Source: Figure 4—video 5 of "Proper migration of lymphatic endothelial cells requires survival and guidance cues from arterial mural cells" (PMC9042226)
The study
The authors film living zebrafish embryos to ask which neighbouring cells and which signals influence LECs as the trunk lymphatic network forms. They use cell ablation and inhibitors of chemokine and growth factor signalling.

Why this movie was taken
It is the untreated control (E3 water, the embryo medium) for embryos given AMD3100, an inhibitor of the chemokine receptor Cxcr4. Medium or drug was added at 51 hours post fertilization, when LEC precursors had reached the horizontal myoseptum. The embryo is Tg(fli1a:lifeact-EGFP);Tg(kdrl:mCherry): lifeact-EGFP reports actin in endothelial cells, including fine protrusions (filopodia), and kdrl:mCherry labels blood vessels. Colours are not stated for the movie; lifeact appears to be the inverted grey/black and mCherry the magenta. Single panel, confocal stack images, a zoomed-in view of a larger trunk movie (video 6). The printed clock runs from 00:00:00 to 13:02:30 (apparently h:min:s). Scale bar 50 µm.

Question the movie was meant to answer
Without the inhibitor, how do LECs and their filopodia behave over time, and where do any protrusions point?

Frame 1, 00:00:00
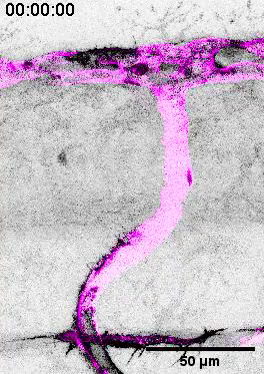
The lymphatic precursors have reached the horizontal myoseptum, the connective-tissue sheet separating dorsal from ventral trunk muscle, and are poised to leave it. In zebrafish, these cells sprout from the posterior cardinal vein, pause here as parachordal LECs, then migrate dorsally and ventrally along arterial vessels to assemble the trunk lymphatics; Cxcr4 and Cxcl12 signalling controls their departure from the septum (PMC11457512). This untreated embryo shows the behaviour against which Cxcr4 blockade will be judged.

One intersegmental vessel crosses the myoseptum and climbs to the dorsal longitudinal anastomotic vessel. Strong kdrl:mCherry with little lifeact along much of its shaft fits an established blood vessel, probably an artery, though identity cannot be settled without flow. Where it crosses the myoseptum, an elongated, actin-rich cell or cells, presumably LECs, lie along the septum; their mCherry may persist from their venous origin. Long, thin processes extend along the septum in both directions, and shorter filopodia point ventrally, so these cells are exploring without one dominant direction. Actin-rich endothelium with short filopodia also lines one side of the intersegmental vessel for about the first 50 µm above the crossing. It could be vessel wall or a LEC already starting upward; later movement should distinguish these.

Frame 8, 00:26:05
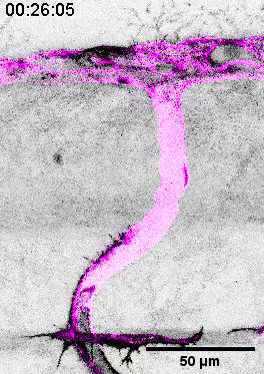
The LECs at the myoseptum are redistributing their protrusions rather than moving their bodies, as expected of cells sampling their surroundings through rapid actin assembly and disassembly. The long processes along the septum have shortened on both sides, by roughly 8 µm at the outer arm and 5 µm beyond the vessel crossing. The outer arm has drawn back to a blunt, dorsally hooked tip, while the neighbouring endothelial process, already pointing toward it across the gap, has gained only 2–3 µm. Meanwhile the ventral protrusions have grown: one beside the vessel crossing is now a long spike, and farther along the septum another has become a branched tuft. This shift toward ventral probing could precede ventral migration, but one interval cannot separate a guided bias from ordinary filopodial turnover.

The actin-rich endothelium along the lower intersegmental vessel has swapped some filopodia, yet its upper limit has not clearly advanced. It therefore remains undecided whether this is a climbing LEC or vessel wall.

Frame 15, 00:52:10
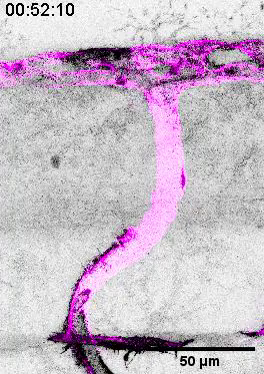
The LECs have pulled in most of their long protrusions while their bodies stay on the myoseptum. The long ventral spike beside the vessel crossing is gone, and the branched tuft has collapsed to a short, bent process, with a row of stubby filopodia along the ventral edge nearby. The thin process along the septum on the other side of the crossing has retracted by about 14 µm and the outer arm by about 4 µm. The neighbouring endothelial process has withdrawn too, so the gap between them has widened. The ventral shift seen earlier was therefore not sustained and looks more like filopodial turnover, with actin bundles probably disassembling where no contact or signal stabilised them.

Along the lower intersegmental vessel, the actin-rich endothelium also has fewer, shorter filopodia, and its upper limit has not clearly advanced. That gives no support yet for a climbing LEC, though a paused one remains possible. Simultaneous loss could reflect a quiet phase, but fine filopodia may also be lost to a small focus change.

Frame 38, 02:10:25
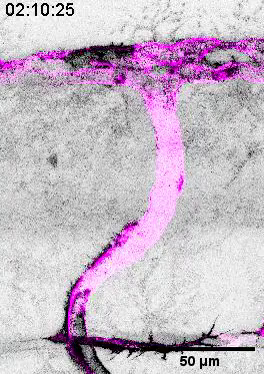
The LEC at the myoseptum has left its quiet phase and is extending along the septum toward its neighbour. Its actin-rich end has advanced by roughly 15 µm while the cell body has thinned, so the cell seems to be stretching forward rather than simply swapping filopodia. The leading end now forks, with one long spike pointing dorsally and another branch reaching toward the neighbouring endothelial process; only a short interval separates them. An mCherry-rich, actin-poor patch has appeared there, but it could be part of either cell or material at another depth, so contact is unproven. Branching suggests renewed actin assembly at a tip still choosing a path.

Ventral filopodia persist along the body, and a thin process again trails from its opposite end, so the dorsal spike is not yet an overall dorsal bias. Along the lower intersegmental vessel, the endothelium has regained short filopodia with little advance of its upper limit, weakening the case for active climbing.

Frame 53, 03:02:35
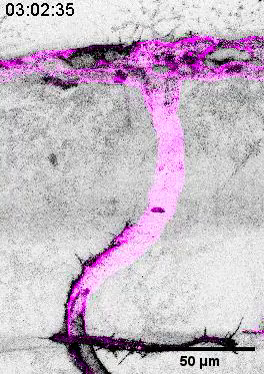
The LEC at the myoseptum continues to extend along the septum, its actin-rich front gaining roughly another 10 µm while its opposite end stays near the vessel crossing. The cell is therefore still elongating more than moving as a whole. Its filopodia are less persistent than this advance: the dorsal spike disappeared as ventral filopodia multiplied, then a new dorsal spike formed at the advanced front, with shorter processes around it. Short-lived probing in several directions, with sustained extension along the septum, suggests that the septum or its cues stabilise the front better than any dorsal or ventral signal does so far.

Only a few micrometres now separate the front from the neighbouring endothelial process, which has barely moved. The mCherry-rich patch between them has gone, arguing against an established bridge.

The endothelium lining the lower intersegmental vessel has lengthened some filopodia pointing into the surrounding tissue, but its upper limit remains stationary. A new actin-rich patch beneath the dorsal anastomotic vessel may be remodelling endothelium or a cell entering focus.

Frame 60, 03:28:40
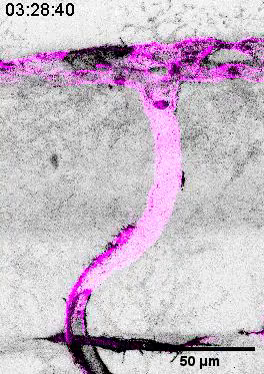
This time point gives no new view of what the LECs are doing. Its lifeact picture is the one already shown at 01:44, matching down to the grain of the unlabelled tissue. The shorter outer arm, the missing dorsal spike and the forked tip on the neighbouring process are therefore an earlier state repeated, not a retraction. The state at 03:02, with the LEC's front only a few micrometres from that process, remains the latest reliable one.

The kdrl:mCherry signal differs from 01:44 and appears to be newly recorded. It shows the intersegmental vessel intact and in place, and a small patch along the septum where the LEC's outer arm ran. That fits the arm still being there but cannot show its tip.

Because the two markers seem to come from different times, their overlap cannot be read as biology. The near side of the lower vessel seems to lose its separate lifeact rim only because an older actin picture lies over a slightly shifted vessel. The mismatch is informative in one way: a small spot at the vessel's far edge falls outside the mCherry here and is still dark with lifeact, so it is an actin-bearing spot at the wall rather than an mCherry accumulation.

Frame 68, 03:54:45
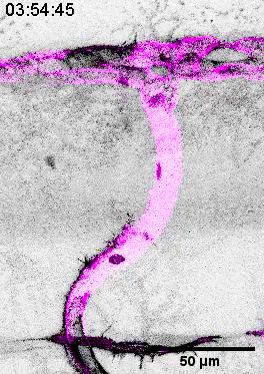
The LEC has drawn back the outer part of its arm since 03:02, the last time its lifeact was newly recorded, by roughly 7 µm. The bulky front with its dorsal spike has become a tapering tip with small side branches. The arm itself persists, so the long advance along the septum has been trimmed rather than abandoned. The neighbouring process has hardly moved, and the gap between them has widened again.

Ventral filopodia still line the LEC body, a fine branched one points dorsally beside the vessel crossing, and the thin process beyond the crossing has lengthened along the septum. The cell is probing along and on both sides of the septum while its crossing end stays in place.

Endothelium along the lower intersegmental vessel keeps clusters of filopodia reaching into the surrounding tissue. Its uppermost filopodia reach a few micrometres farther dorsally, but its body has barely advanced, so climbing remains unproven. An oval, lifeact- and mCherry-positive body lies within the vessel outline, well ventral of a similar one seen at 03:02, and a fainter one lies near the dorsal anastomotic vessel. Bodies that appear at different levels of the vessel are more likely passing blood cells than rounded wall cells. A narrow lifeact-positive spot has also appeared at the near edge of the vessel shaft. The actin-rich patch seen beneath the dorsal anastomotic vessel at 03:02 is gone.

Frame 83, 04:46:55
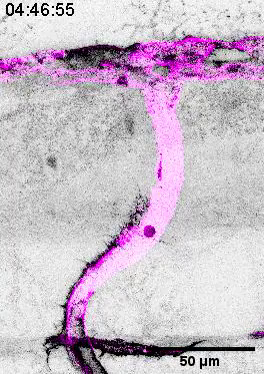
The endothelium along the lower intersegmental vessel is now directing its probing dorsally, the best evidence so far that it includes a LEC starting to climb. Its foremost filopodia have moved up beside the vessel in successive steps, gaining roughly 12 µm, and now form a dense, branched, actin-rich crown. The thicker body behind has advanced little, so this is protrusion ahead of migration, and an angiogenic wall cell is still possible. A cue on or near the vessel, such as Cxcl12, could bias the growth, but this control movie cannot identify it.

The LEC on the myoseptum shows no such persistence. Its ventral filopodia stayed numerous at first, then mostly disappeared, while its outer arm shortened to a thin, dorsally hooked tip. At the opposite end, the long process along the septum gave way to short branches and one ventrally curled filopodium.

The oval body in the vessel outline vanished, and a round one appeared farther dorsally, which favours a cell in the lumen over a fixed wall cell.

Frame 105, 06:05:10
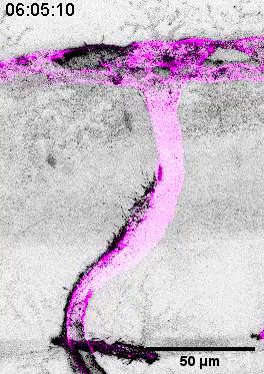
The actin-rich endothelium along the lower intersegmental vessel is now climbing in earnest, which makes a LEC migrating dorsally the likeliest reading. Its crown of filopodia has moved up the same side of the vessel at each step, gaining roughly another 10 µm. Dense lifeact now thickens in the zone that held mainly fine protrusions, so the cell is filling in behind its front. Filopodia have thinned out along the lower stretch, concentrating protrusion at the leading end. Close tracking of the vessel fits adhesion to it or a vessel-associated cue, though a wall cell remains possible.

The LEC on the myoseptum did the reverse. Its outer arm first branched and put out ventral filopodia, then withdrew by roughly 20 µm to a blunt, nearly bare end. Whether it is joined to the climber at the crossing, and shortening as cell mass moves upward, is only a guess.

The round body is gone, consistent with a cell passing through the lumen.

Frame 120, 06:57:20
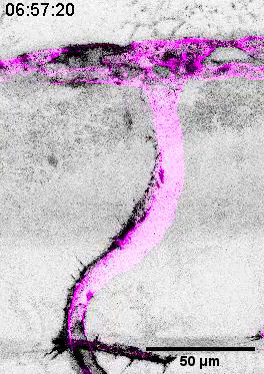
The climber is speeding up along the intersegmental vessel and has changed the shape of its front. Its foremost lifeact gained roughly 15–20 µm, about 6 µm in the first half and the rest in the second, and the bushy crown has become a thin process pressed against the vessel with only small side filopodia. The denser region behind moved up by less, so the cell is stretching as it climbs. Adhesion to the vessel surface, or a cue held there, probably stabilises forward growth over sideways probing. The front has passed a lifeact-positive spot at the vessel's near edge that has stayed in place since 03:54, probably part of the vessel wall. This favours a separate LEC crawling over the vessel, without excluding a wall cell.

The LEC on the myoseptum has thinned and re-extended its outer arm by about 8 µm to an actin-rich, forked tip, with ventral filopodia behind it. Its opposite end sprouted a cluster along the septum and ventrally. Because the arm lengthened while the climber advanced, the earlier guess that climbing draws it in is weakened.

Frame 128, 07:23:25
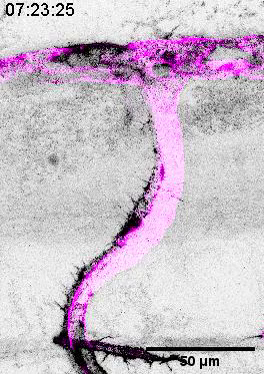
The climber is still advancing toward the dorsal anastomotic vessel, but it has resumed sideways probing. A branched filopodial tuft now lies roughly 8 µm beyond the former front, joined to the cell by a sparse, beaded line of lifeact; part of it could belong to another cell at that depth. Behind it, lifeact has condensed into a compact bulge with new filopodia, suggesting that the body is gathering and pulling up behind the tip. The previous note's thin, smooth front was therefore a passing phase, not a lasting switch away from sideways probing. A fine process also crosses the vessel's face, consistent with a cell exploring its surface. The lifeact-positive spot at the vessel edge remains in place, as expected of vessel wall.

The LEC on the myoseptum has lengthened its outer arm slightly, by a few micrometres, and multiplied its ventral filopodia, while the cluster at its opposite end retracted to a blunt point. Both regions remain active, so the climber's advance has not silenced probing along the septum.

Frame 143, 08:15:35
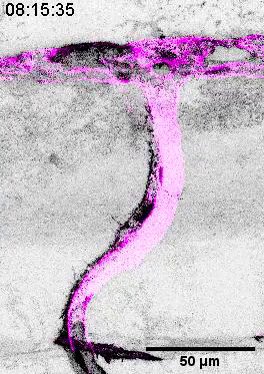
The climber has consolidated its reach toward the dorsal anastomotic vessel. The sparse, beaded line of lifeact has filled into a nearly continuous process along the intersegmental vessel, ending roughly 10 µm short of the anastomosis. That makes the former tuft most likely the climber's own front. It first lost its branches, then the process extended roughly 8 µm beyond it. The dense bulge behind moved up by a similar amount, so the body is following, probably by contraction and new adhesion to the vessel surface. Side filopodia are sparse again, and the lower stretch has become a thin, smooth trailing strand. Lifeact now lines most of the vessel, so more than one cell could be involved.

The LEC on the myoseptum has quietened: its outer arm first lost many ventral filopodia, then shortened by roughly 8 µm to a tapered tip. This could be another turnover cycle, since earlier retractions reversed; it does not establish coupling to the climber.

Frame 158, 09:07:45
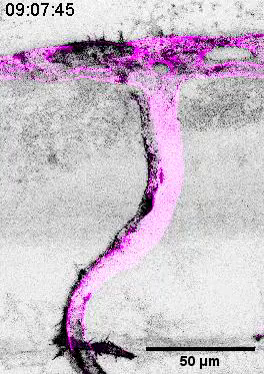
The climber has reached the corner beneath the dorsal anastomotic vessel and is widening its foothold there more than lengthening. Its tip rose by only about 5 µm, bending away from the intersegmental vessel along the anastomosis's underside. It first appeared as faint, detached lifeact beside the vessel, then filled in as a continuous hook. Behind it, the thin process has broadened into a band several micrometres wide, probably as membrane and cytoplasm flow in. The dense bulge has smoothed out and moved up only slightly, so the body still lags. The fine process across the vessel, present since 07:23, strengthened and branched at the far edge by 08:41, then vanished. This sideways probe lasted over an hour but was not consolidated.

The LEC on the myoseptum steadily withdrew its outer arm by roughly 12 µm while sprouting short filopodia from its dorsal edge and opposite end, and the arm now carries only about two thirds of the lifeact area it had at 08:15. The neighbouring process extended briefly, then retreated. The anastomotic vessel also gained short dorsal filopodia, so renewed protrusion is not confined to LECs.

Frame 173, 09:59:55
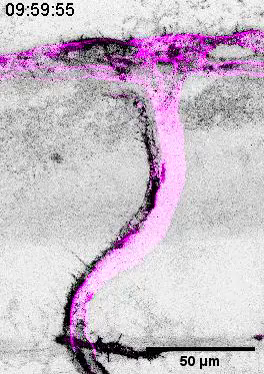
A second dense mass of lifeact is now leaving the myoseptum beneath the climber. Around the crossing, actin first thickened on the climber's side of the vessel, and by now it fills roughly the first 25 µm above the septum. The climber's own dense region lies more than 40 µm farther dorsally, so this is more likely a second LEC starting up the same track than the climber's rear, though one long cell moving actin along itself is possible.

The climber has turned the corner and is growing along the underside of the dorsal anastomotic vessel. Faint, fine processes first fanned out from its hooked tip, then one consolidated into a thin, lifeact- and mCherry-positive arm about 15 µm long. The arm parallels the anastomosis a few micrometres below it, so vessel-associated cues or matrix may guide it without continuous contact. In zebrafish, LECs migrating dorsally from the septum build the dorsal longitudinal lymphatic (PMC8205915), which strengthens the LEC reading. The dense bulge has risen by roughly 8 µm, so the body is following. Two actin-rich edges with a paler interior below it suggest a flattened or widening cell; a lumen cannot be claimed.

The LEC on the myoseptum has re-extended its outer arm by roughly 13 µm, first as a thin, nearly bare process that later thickened and sprouted dorsal filopodia. The recent withdrawal was therefore another turnover cycle; the neighbouring process has not responded.

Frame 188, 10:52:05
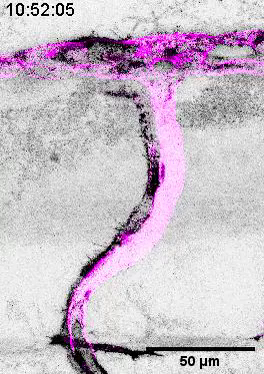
The second dense mass is climbing behind the leader. In this interval it has risen by roughly 20 µm, from the stretch just above the myoseptum to about 25–45 µm along the vessel, leaving only a thin strand at the crossing, with short filopodia replacing one long side probe. It moves faster than the leader's body, from which a paler stretch separates it. This favours a following LEC over the leader's rear being drawn up, but no cell boundary is visible.

The leader is reinforcing its new arm and pulling its body up behind it. The arm beneath the dorsal anastomotic vessel first filled with lifeact and lengthened by about 5 µm, then gave back much of that gain but kept its thickness, so it is a stabilised protrusion with little net advance. Meanwhile its dense region rose roughly 6 µm, to lie beside the fixed lifeact-positive spot at the vessel edge, probably by contraction against new adhesions, and the pale-centred region beneath it has lengthened.

The LEC on the myoseptum has slimmed and lost its dorsal filopodia, leaving a short ventral spike near its tip. Its outer arm barely changed in length, but its lifeact area fell by about a third. Actin may be passing from it into the follower, or simply thinning.

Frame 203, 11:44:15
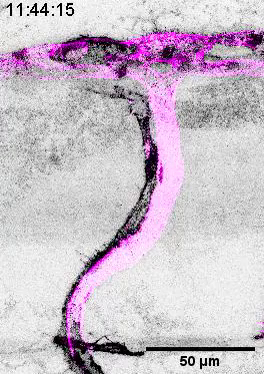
The leader is advancing along the underside of the dorsal anastomotic vessel while its body closes in on the corner. The arm first forked without gaining ground, then extended about 7 µm as a thin, faint process, so the earlier stall was a pause. Behind it, the cell has spread at the corner into a pale patch bordered by lifeact and short spikes, probably a flattened sheet anchoring the turn. The dense lifeact rose another 6 µm or so and now lies mostly above the fixed spot at the vessel edge, as expected if contraction against those adhesions pulls the body forward. The pale-centred stretch below has lengthened and smoothed. The lower dense mass has shifted dorsally by about another 5 µm, more slowly than before, and is merging with a thicker patch already lying farther up. This still fits a following LEC better than a rear drawn up from the septum.

The LEC on the myoseptum withdrew its outer arm by about 8 µm, held that length, and then grew longer, branched dorsal filopodia. Its probing again changes direction without progress along the septum, unlike the leader's directed advance.

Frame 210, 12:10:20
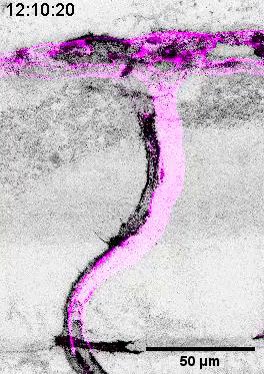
The leader is now moving its bulk rather than its front. Its densest lifeact has shifted up roughly 10–15 µm, well above the fixed lifeact-positive spot at the vessel edge, and fills what was a narrow neck below the corner, turning it into a broad band. The top of this dense zone has barely advanced, so the body is packing in behind the turn. The pale-centred stretch, with actin-rich edges, now reaches up past the spot, consistent with a flattened or widened cell being drawn along, though still not proof of a lumen.

The arm beneath the dorsal anastomotic vessel has faded and broken up, with a faint patch near its former end. Actin has probably thinned there, or the arm has left the focal plane; either way, the latest extension is not visible as a continuous process.

The lower mass has drawn up its own trailing part and gathered into a compact bulge near 50 µm along the vessel, with a few outward filopodia. Front and rear of this bulge behave like a cell body catching up, which fits the following LEC inferred from its path up from the septum.

The LEC on the myoseptum has exchanged its dorsal filopodia for a thicker arm with a forked tip, with little change in reach.

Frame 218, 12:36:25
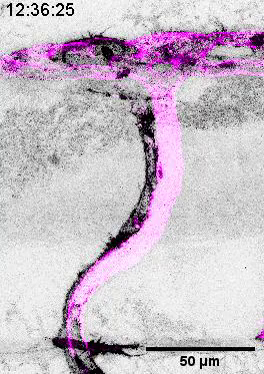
The leader has rebuilt its arm beneath the dorsal anastomotic vessel and packed its actin-rich bulk up to the corner. A thin, beaded line of lifeact again runs almost continuously from the turn to where the faint patch lay, so its actin had thinned or left focus, but the path was kept. A faint line has also begun to cross the intersegmental vessel from the corner in the opposite direction. Behind the arm, dense lifeact has risen about 5–6 µm into the pale corner sheet and become more compact, while the pale-centred stretch with actin-rich edges has lengthened upward by more than 10 µm. Contraction behind new adhesions probably gathers actin at the turn.

The lower bulge has followed by only a few micrometres. It has lost its long side filopodium and flattened along the vessel. The stretch between the two dense masses is therefore lengthening, again as expected if a leader and a follower move at their own pace, though an anchored rear would look similar over this interval alone.

The LEC on the myoseptum has only slimmed its forked tip, and its end at the crossing stays in place.

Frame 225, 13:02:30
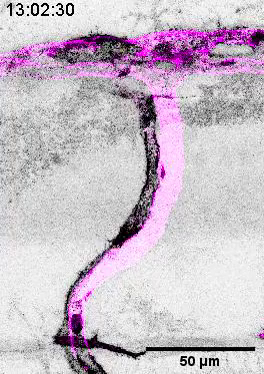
The leader is changing probes at the corner. Its arm beneath the dorsal anastomotic vessel has shortened by roughly 10 µm to a blurred, mCherry-positive stub, while the faint line that had begun to cross the intersegmental vessel is now a hair-thin process reaching just past its far edge. Earlier arms here faded and returned, and focus may hide part of this one, so a lasting change of direction is unproven. Dense lifeact stays packed at the turn, which suggests that the body is held there while the tips sample both sides.

The lower bulge has broadened and shifted dorsally by a few micrometres. Since 09:33 it has come about 50 µm up from the septum behind the leader, so a following LEC is the likelier reading, although junctions are not visible. A dark, lifeact- and mCherry-positive body has appeared inside the vessel near the crossing, like the earlier ones probably a blood cell.

The LEC on the myoseptum has lost its fork and narrowed into a smooth, ventrally angled arm with a hooked tip, with little change in reach. Over 13 hours its probes repeatedly reversed, but the net result is an arm roughly 30 µm shorter with only about a quarter of its original lifeact area, while its end at the crossing stayed. The leader's front, in contrast, persisted along the vessel. That contrast is the baseline for Cxcr4 blockade, but does not show Cxcr4 dependence.

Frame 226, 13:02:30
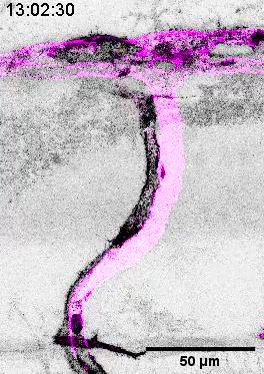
The system shows no change here: the clock still reads 13:02:30 and every cell and protrusion matches the previous frame, so this is the same time point repeated, not a pause in the LECs. It cannot show whether the hair-thin process across the intersegmental vessel is stabilised, or whether the leader's shortened arm beneath the dorsal anastomotic vessel regrows.

The recording therefore ends with the leader's dense lifeact gathered at the corner and a second dense mass, probably a following LEC, part-way up the vessel. The LEC on the myoseptum keeps its end at the crossing, with a thin, shortened arm.

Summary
LECs leave the horizontal myoseptum by extending actin-based protrusions, stabilising some and pulling the body after them. The intersegmental vessel supplies a likely track. Until about 03:54, filopodia on the myoseptum LEC and on actin-rich endothelium beside the lower vessel grew and collapsed with little sustained dorsal progress. By 04:46 the latter, most likely a LEC, had formed a dorsal crown of filopodia. Its front then climbed, reached the corner beneath the dorsal anastomotic vessel by 09:07, and by 09:59 had turned along its underside. The front rose by about 65 µm along the vessel in those five hours. Dense lifeact followed later, reaching the corner by 12:36, while the arm beneath the anastomosis repeatedly extended and faded. At 13:02 a hair-thin process pointed the opposite way.

From about 09:33 a second dense mass left the crossing and moved about 50 µm up the same track by 13:02, probably a second LEC following the first. The myoseptum LEC kept its end at the crossing and cycled its filopodia, but its arm finished roughly 30 µm shorter, with only about a quarter of its original lifeact area. The lifeact picture shown at 03:28 repeats 01:44, so no retraction can be read there.

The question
The movie answers this partly. Without inhibitor, filopodia are short-lived and numerous. On the myoseptum LEC they point along the septum, ventrally and dorsally, with no lasting preference (00:00, 03:02, 07:23). On the presumed climbing LEC, side filopodia point into surrounding tissue, but persistent growth runs dorsally along the vessel (04:46 to 09:07), then beneath the anastomosis (09:59, 10:52). Protrusion precedes the bulk of the cell.

The directional behaviour is clear for this one vessel. It fits other work in which LECs leave the septum along arterial substrates under Cxcr4 and Cxcl12 control (PMC11457512). LEC identity, cell number and the vessel's arterial identity are not established here. In the study's companion AMD3100 movie, a front beside one vessel gained only about 20 µm in some 12 hours and ended far below the anastomosis. One vessel from each condition cannot show that Cxcr4 guides growth; that needs filopodial angles and climbing rates across several embryos.

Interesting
First, the myoseptum arm lost lifeact area while actin-rich material accumulated along the vessel, and a dense mass entered the vessel track at 09:33 to 09:59, soon after the arm's sharp shrinkage from 07:49 to 09:07. Cells may be passing from septum to vessel, or the two may be independent. Confidence is moderate to low, because the arm also re-extended during part of this time and lifeact area is not cell volume. Photoconverting the myoseptum cell, or mosaic membrane labelling, would decide.

Second, two dense masses travelled up the vessel about 50 µm apart, joined by a strand with actin-rich edges and a paler interior. A leader with a follower is likelier than one stretched cell, because the second mass started at the septum and moved at its own pace; the strand could also be an early tube. The movement is clear, the cell number is not. A nuclear lymphatic reporter, junction labelling and optical cross-sections would separate these.

Third, the leader's arm beneath the anastomosis faded at 12:10 and reappeared at 12:36 along much the same path. Thin membrane may persist when actin thins, preserving a route. Confidence is low to moderate, since focus could mimic fading. A membrane reporter with lifeact in deeper, faster stacks would test it.

